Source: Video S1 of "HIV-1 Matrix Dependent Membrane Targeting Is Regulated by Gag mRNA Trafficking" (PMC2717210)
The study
Gag is the HIV-1 structural protein that multimerises to form virus particles. The authors express Gag in human cells from mRNAs that leave the nucleus by different routes, either the native viral Rev route or one using a hepatitis B virus RNA element (PRE), and compare the distribution, assembly and budding of the Gag produced.

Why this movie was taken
It is the Rev-dependent condition of a live-imaging pair; Video S2 is the PRE-dependent one. Human 293T cells were transfected with Rev-dependent HIV-1 Gag-GFP. Green is GFP fused to Gag, so it shows the total Gag-GFP population, not only assembled Gag. Single panel, spinning-disc confocal; at each time point the Z sections are overlaid into one extended-focus image. One frame every 20 min, 41 frames; the printed clock (h:min:s) runs from 0 to about 13 h 20 min. Zero is the start of filming, 6 h after transfection by the caption (the Methods say 8 h). No scale bar is given.

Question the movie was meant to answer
Where is Gag-GFP in the cells, and how do its distribution and brightness change over time?

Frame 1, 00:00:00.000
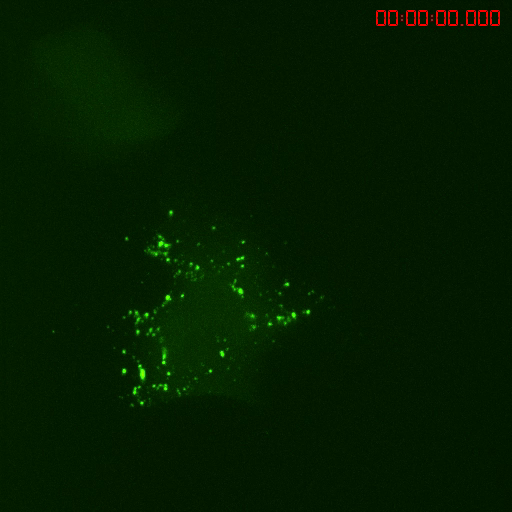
This 293T cell is making HIV-1 Gag-GFP from an unspliced viral mRNA, which the nucleus would normally retain. In the native route, Rev binds the RNA's Rev response element and recruits the exporter CRM1. In other work, Gag translated in the cytosol begins as monomers or small oligomers, is anchored to PI(4,5)P2-rich plasma membrane by its myristoylated matrix domain, multimerises through capsid and nucleocapsid contacts on RNA, and buds with ESCRT help. The experiment asks whether the export route, set in the nucleus, influences where Gag goes afterwards; this Rev-dependent cell is the reference for the PRE version.

Six to eight hours after transfection, the central cell has already concentrated Gag into many discrete puncta over a weak diffuse cytoplasmic pool. The puncta gather in the cell's outer parts and extensions, leaving the middle, probably over the nucleus, sparser. That suits assembly at the plasma membrane, but the larger, elongated bodies could be clustered assembly sites or Gag in endosomes, and the Z overlay cannot separate surface from interior. A neighbouring cell holds only faint, diffuse signal without resolvable puncta, perhaps because it expresses less Gag or started later, though it may also lie partly out of focus.

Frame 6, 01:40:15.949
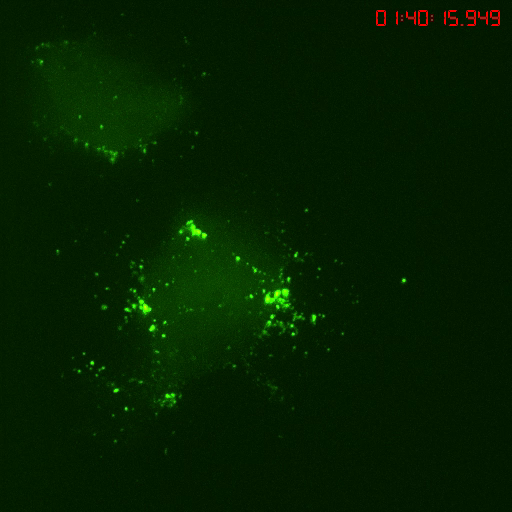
The neighbouring cell has now crossed from soluble Gag to assembled Gag. Its diffuse pool was there first, without any resolvable punctum; the first faint ones appear at its edge by 20 min, become clear by 40 min, then multiply and brighten along the margin. This order fits a concentration threshold: Gag made in the cytosol builds up until membrane-bound molecules multimerise faster than they disperse. In other work HIV-1 Gag also needed a critical cytosolic concentration before it associated with the plasma membrane [PMC6123448], and sites accumulated over 1–2 h after the first appeared [PMC2766258]. It also favours the earlier idea of a later start, though a focus change could have helped reveal the puncta.

The central cell, further along, keeps synthesising Gag: its diffuse pool grows by more than half while puncta also increase in and around it. Short rows of Gag along its borders at 20–40 min give way to compact clusters at the cell's corners by 1 h, perhaps through lateral gathering of assembly sites, endocytosis, or membrane folding as the cell changes shape. Small puncta now scatter well beyond both cell bodies. They may be Gag on thin protrusions or released particles stuck to the substrate; 20-min sampling shows no budding event directly.

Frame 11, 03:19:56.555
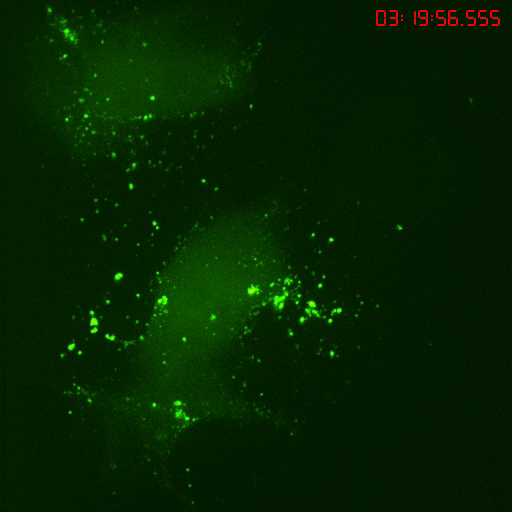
Both cells keep making Gag faster than assembly and loss remove it: the diffuse cytoplasmic pool brightens in each, while small puncta continue to line the central cell's border. Assembled Gag is meanwhile redistributed as the cells change shape. The central cell narrows and elongates; its compact corner cluster facing the neighbour persists to 2 h but is gone by 2 h 20, whether by dispersal, release, uptake or leaving the imaged depth.

On one flank, large Gag bodies separate from the cell body and shift farther outward, with a row of puncta bridging part of the gap at 3 h. That favours Gag carried on thin protrusions or on unlabelled neighbouring cells, and argues against all outlying Gag being fixed to the substrate.

The neighbouring cell repeats the central cell's earlier sequence: Gag lines its margin until about 2 h 20, then gathers at one corner. That corner adjoins a second, dimmer body, probably another cell partly overlapped by the bright one and clearer by 3 h 20. Many of the puncta that multiply here lie over this dimmer body or along the seam, so it may be assembling its own Gag or catching particles. Others lie in the space between the neighbour and the central cell, probably as retraction-fibre deposits or released particles.

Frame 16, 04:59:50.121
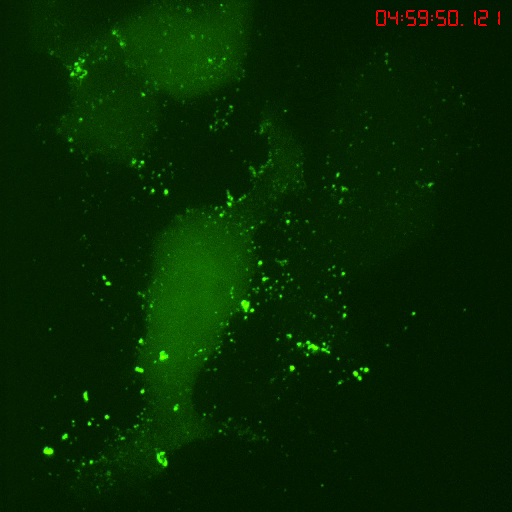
A third 293T cell now follows the same course as the others: a barely detectable diffuse Gag pool appears beside the central cell by about 3 h 40, a few puncta lie over it by 4 h 20, and they multiply by 5 h. This repeat, with a different start time, strengthens the threshold idea, though focus may contribute.

The central cell's cytosolic pool keeps brightening, so synthesis still outpaces assembly and loss. From about 3 h 40 it pushes out a broad process, and by 5 h puncta line one edge of it, consistent with assembly on newly extended membrane. On the flank, loosely grouped puncta give way to one compact body by 4 h 40, perhaps by lateral gathering or uptake into endosomes. Large outlying bodies keep moving.

The neighbouring cell and its dimmer companion now separate clearly into two bodies, both carrying puncta.

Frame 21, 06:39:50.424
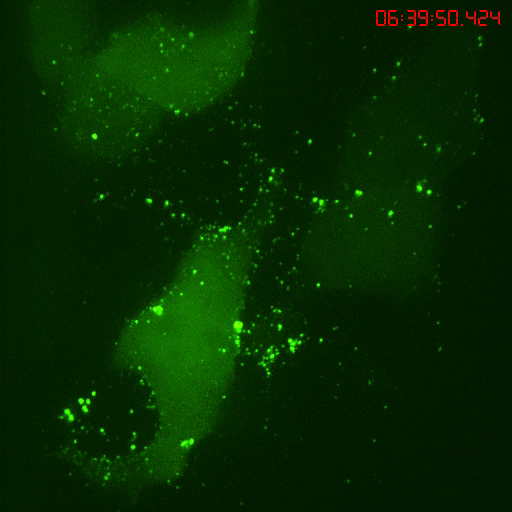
Several cells that started late are building up soluble Gag. The third cell brightens and from about 5 h 40 resolves into an upper and a lower body, probably two cells. Puncta along their apparent border give way to fewer, brighter bodies by 6 h 40, perhaps by gathering at a cell contact. A cell at the corner beyond the upper pair slowly brightens without clear puncta, and a very faint patch of Gag appears at the left edge by about 6 h 20.

The central cell's cytosolic pool rises by about a fifth without a matching contraction, so synthesis still exceeds assembly and loss. Its upper process narrows and loses diffuse Gag but keeps its puncta, as expected if cytoplasm withdraws while assembled Gag stays on membrane or substrate. The compact flank body persists throughout. Single HIV-1 particles assembled in about 9 min and were released about 25 min after onset in other work [PMC2766258], so it is not one budding intermediate; a long-lived assembly cluster or an endosome would fit.

Outlying Gag on that flank draws back toward the cell, perhaps on retracting protrusions or a moving unlabelled cell. Gathering is also reversible: the upper pair's corner cluster lasts to 5 h 40 but is gone by 6 h, through dispersal, release or focus change.

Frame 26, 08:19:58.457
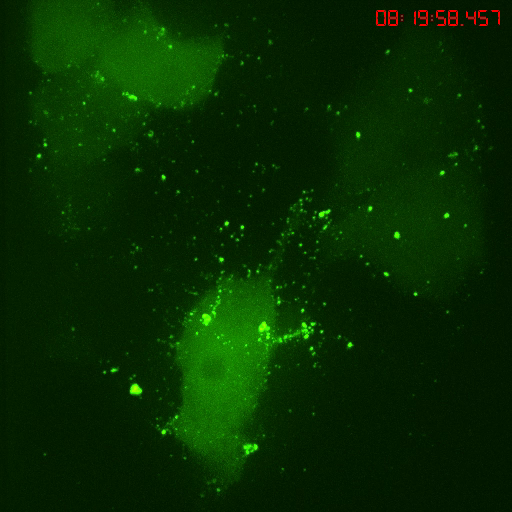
The central cell is pulling in its extensions while assembled Gag stays behind or is drawn along. Its lower process leaves a thin strand of puncta reaching an outlying cluster at 7 h 20; the strand is largely gone by 7 h 40, and the cluster is one compact body by 8 h 20. On the opposite flank, puncta close in and align with the persistent flank body by 8 h 20, strengthening the case for Gag on a thin protrusion or retraction fibre.

A large body at the cell's margin comes to lie over its interior by 7 h 20. Endocytosis could do this, but so could surface transport or the membrane shifting around it. Cytosolic Gag brightens by about a quarter while the cell's area shrinks by about a sixth, so contraction probably explains much of the rise. Small round Gag-poor areas appear from about 7 h, and one remains distinct from 8 h; it is only about a quarter of the cell's width, so it is perhaps a vacuole or nucleolus rather than the whole nucleus.

The corner cell beyond the upper pair keeps brightening. The left-edge cell is clearest at 7 h 40 and then almost vanishes by 8 h, probably by moving out of focus or out of view, and another faint cell emerges below the dimmer of the upper pair by 8 h 20.

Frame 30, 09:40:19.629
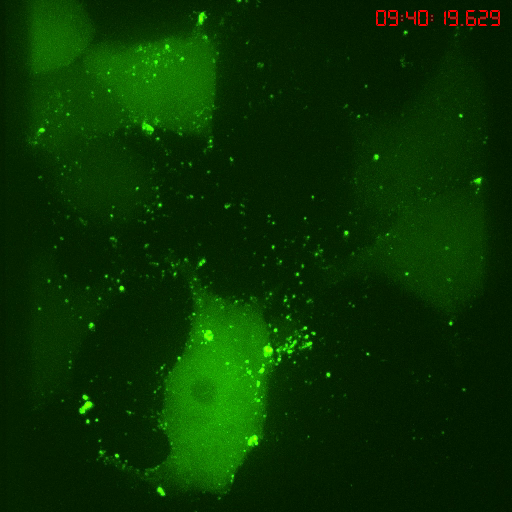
The central cell is still gaining cytosolic Gag faster than assembly and loss remove it. Its diffuse pool brightens by about a fifth while its area stays the same or slightly grows, so contraction cannot explain the rise, though thickening could still contribute. The number of puncta in and around it hardly changes, so most of this added Gag appears to stay soluble or unresolved.

Assembled Gag stays in long-lived bodies that follow the cell's shape. The persistent flank body and the one near the lower margin remain throughout. The upper body alternates between margin and interior, which weakens my suggestion of one-way uptake and favours Gag on a shifting surface, although a peripheral endosome remains possible. The large outlying body breaks into several pieces from 9 h, showing that it was a cluster rather than one structure.

By 9 h 40, the cell curves around a nearly puncta-free space, with processes and Gag puncta along its rim. An unlabelled cell probably occupies it, offering a route for some outlying Gag to move.

The left-edge cell returns from 8 h 40 and brightens, consistent with a late starter moving back into view. The round Gag-poor area travels with the central cell, suggesting a stable internal structure.

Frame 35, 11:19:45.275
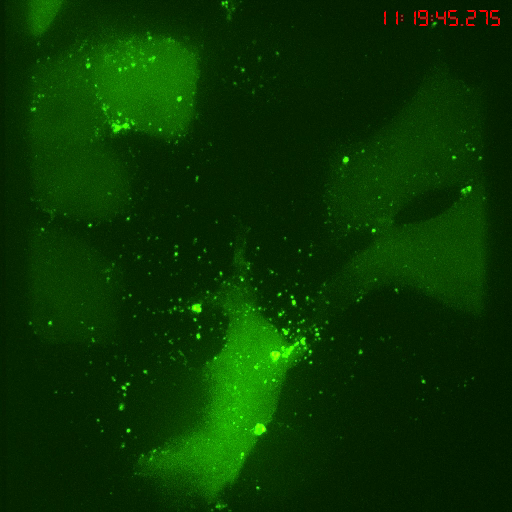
The central cell is contracting and bending, and this separates surface-associated Gag from its cytosol. From 10 h 40 its side facing the puncta-poor space caves in. The hollow has a smooth, rounded edge and a faint out-of-focus glow builds beside it, as if a rounded cell pressed there or part of the central cell rose above the imaged depth. The upper Gag body reaches the margin by 10 h 20 and lies clear of the cytosolic signal by 11 h, so a fixed internal endosome no longer fits. A cluster on a protrusion, retraction fibre or neighbouring cell does. The other two large bodies stay at the opposite margin.

After hours of steady brightening, the central cell's cytosolic Gag levels off as its area shrinks by about a fifth, so supply may no longer exceed loss, or cytosol may have left the focus. The round Gag-poor area fades by 11 h just where the cell caves in, so deformation or defocus may hide it. A similar area shows in the bright cell of the upper pair, suggesting an ordinary cell structure.

The two right-hand cells part along their shared border, supporting two separate cells. A thin gap widens into a lens, while Gag bodies remain near its ends, supporting accumulation at cell contacts. The lower one's dim process now reaches toward the central cell's flank, so some flank puncta may sit on it.

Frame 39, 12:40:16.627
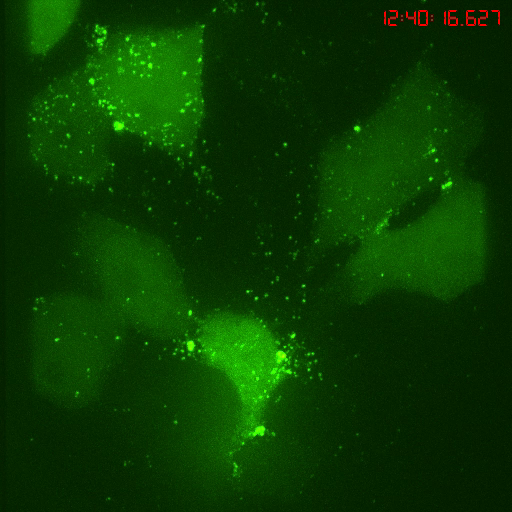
The central cell is rounding up or lifting while assembled Gag stays at its edges. From 12 h its lower half thins between two smooth hollows, and by 12 h 40 it has shrunk to a tail ending at the lower Gag body, with a trail of puncta beyond. Its sharply imaged area falls by about a third, yet the out-of-focus glow around its lower half roughly doubles, so much of the cytosol has probably moved out of the imaged depth rather than been lost. The lower body barely moves, so it is probably held at an attachment site, on the substrate or another cell. The flank cluster also persists after the right-hand cell's dim process retracts, making that process an unlikely carrier.

A left-hand cell migrates in, and the outlying body now lies between it and the central cell, another concentration of Gag near a cell contact.

In the upper pair, puncta on the bright cell nearly double after 11 h 20 although its diffuse pool hardly changes, and their corner cluster compacts into one body by 12 h 20. The dimmer partner gains many puncta from 12 h, yet left-hand cells with a similar diffuse pool have about a fifth as many per area. My threshold idea is therefore too simple: time since expression began, or particles from the brighter neighbour, may matter.

The right-hand pair's gap widens to about 12 h, then narrows, with puncta lining its inner end.

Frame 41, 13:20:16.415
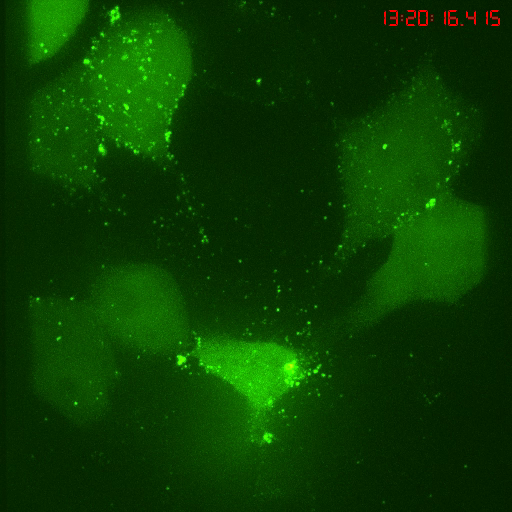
Assembled Gag stays peripheral while the central cell's sharply imaged cytosol is reduced to a compact triangle. A broad out-of-focus glow persists below it, so part of the cell has probably lifted above the imaged depth. Its tail thins to a faint strand by 13 h, yet the lower body stays almost in place, though smaller, supporting an attachment there. The puncta beyond it are lost, through release, detachment or leaving focus. The flank body persists without measurable growth, although its signal is saturated, so a small gain would be hidden.

The corner cell, long diffuse, shows its first strong puncta at 13 h 20 after only faint candidates, repeating the soluble-then-assembled order, though more of it has also entered view. The left-hand cell rounds up and brightens but still has few puncta, so brightness alone remains a poor predictor.

The right-hand pair closes most of its gap, with Gag lining the re-formed contact. The lower partner brightens with few puncta and extends its process again, while the flank cluster remains as before, so the cluster does not follow the process.

Over 13 h, soluble Gag in the central cell rises about sixfold, while puncta in and around it increase only early and end near their starting number. Assembled Gag stays at margins, protrusions and cell contacts; budding itself was never resolved.

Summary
The 293T cells translate Gag-GFP from Rev-exported mRNA. Soluble Gag accumulates in the cytosol, and part of it concentrates into puncta at cell margins, as expected if membrane-bound Gag multimerises there. At time zero the central cell already has many peripheral puncta over a weak diffuse pool, while a neighbour has only diffuse Gag. That neighbour gains its first margin puncta by 20 min, and further cells start later (about 3 h 40, 6 h 20 and 8 h 20). Diffuse Gag brightens in nearly all cells, so synthesis probably outpaces assembly and loss; in the central cell it rises steadily to about 9 h 40 and then nearly levels off.

Assembled Gag then moves with the cells' shape. It gathers into compact bodies, disperses, or stays on membrane or substrate when cytoplasm withdraws, as along the central cell's upper process by 6 h 40 and its tail from 12 h. By 13 h 20 the central cell is a bright compact triangle with Gag bodies at its edges, and glow around it suggests that part of it has rounded up out of focus. Budding was never resolved.

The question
Gag-GFP occupies two places: a diffuse cytoplasmic pool, and puncta or larger bodies mostly at margins, protrusions and cell contacts, with scattered puncta outside the bright cell bodies. The central cell's diffuse pool brightens about sixfold, but puncta in and around it increase only over the first 2 h. Across the field, puncta rise about fourfold by 5 h 20 as more cells join, then stay roughly constant. The frames at 0, 3 h 20, 8 h 20, 11 h 20 and 13 h 20 show this.

The movie answers the question partly. Distribution and the brightening trend are clear. The Z overlay cannot separate surface from endosomal Gag, 20-min sampling misses budding, and focus or thickness changes limit brightness comparisons. The paired PRE-dependent movie differs strikingly: its cells fill with smooth, diffuse Gag, bright enough to saturate the display, yet show very few bright puncta. The bare difference suggests that the export route affects assembly, but each movie is one field and equal exposure is not stated.

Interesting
1. Diffuse Gag predicts puncta poorly. The left-hand and lower right cells at 13 h 20 have about three times the diffuse signal of the central cell at 0 h, but a third or less of its puncta per area; the PRE-dependent cells extend this. Time since expression, membrane PI(4,5)P2 or Gag's competence to assemble may differ. The mismatch is clear; its cause is uncertain. Track cells from first expression with a PI(4,5)P2 sensor and measure Gag multimerisation by FRET.

2. Large Gag bodies last for hours: the flank body persists from about 4 h 40 to the end, whereas single particles were released about 25 min after assembly began in other work [PMC2766258]. It could be clustered assembly sites, retained particles or an endosome. Persistence is fairly certain, identity is not. Use photobleaching, a surface-accessible dye, tetherin knockdown and correlative electron microscopy.

3. Gag collects at cell contacts, as where the right-hand pair rejoins at 13 h 20. This might reflect polarised assembly, particle transfer or overlapping membranes. Confidence is moderate. Label membranes, and mix Gag-GFP cells with differently labelled non-expressing cells.

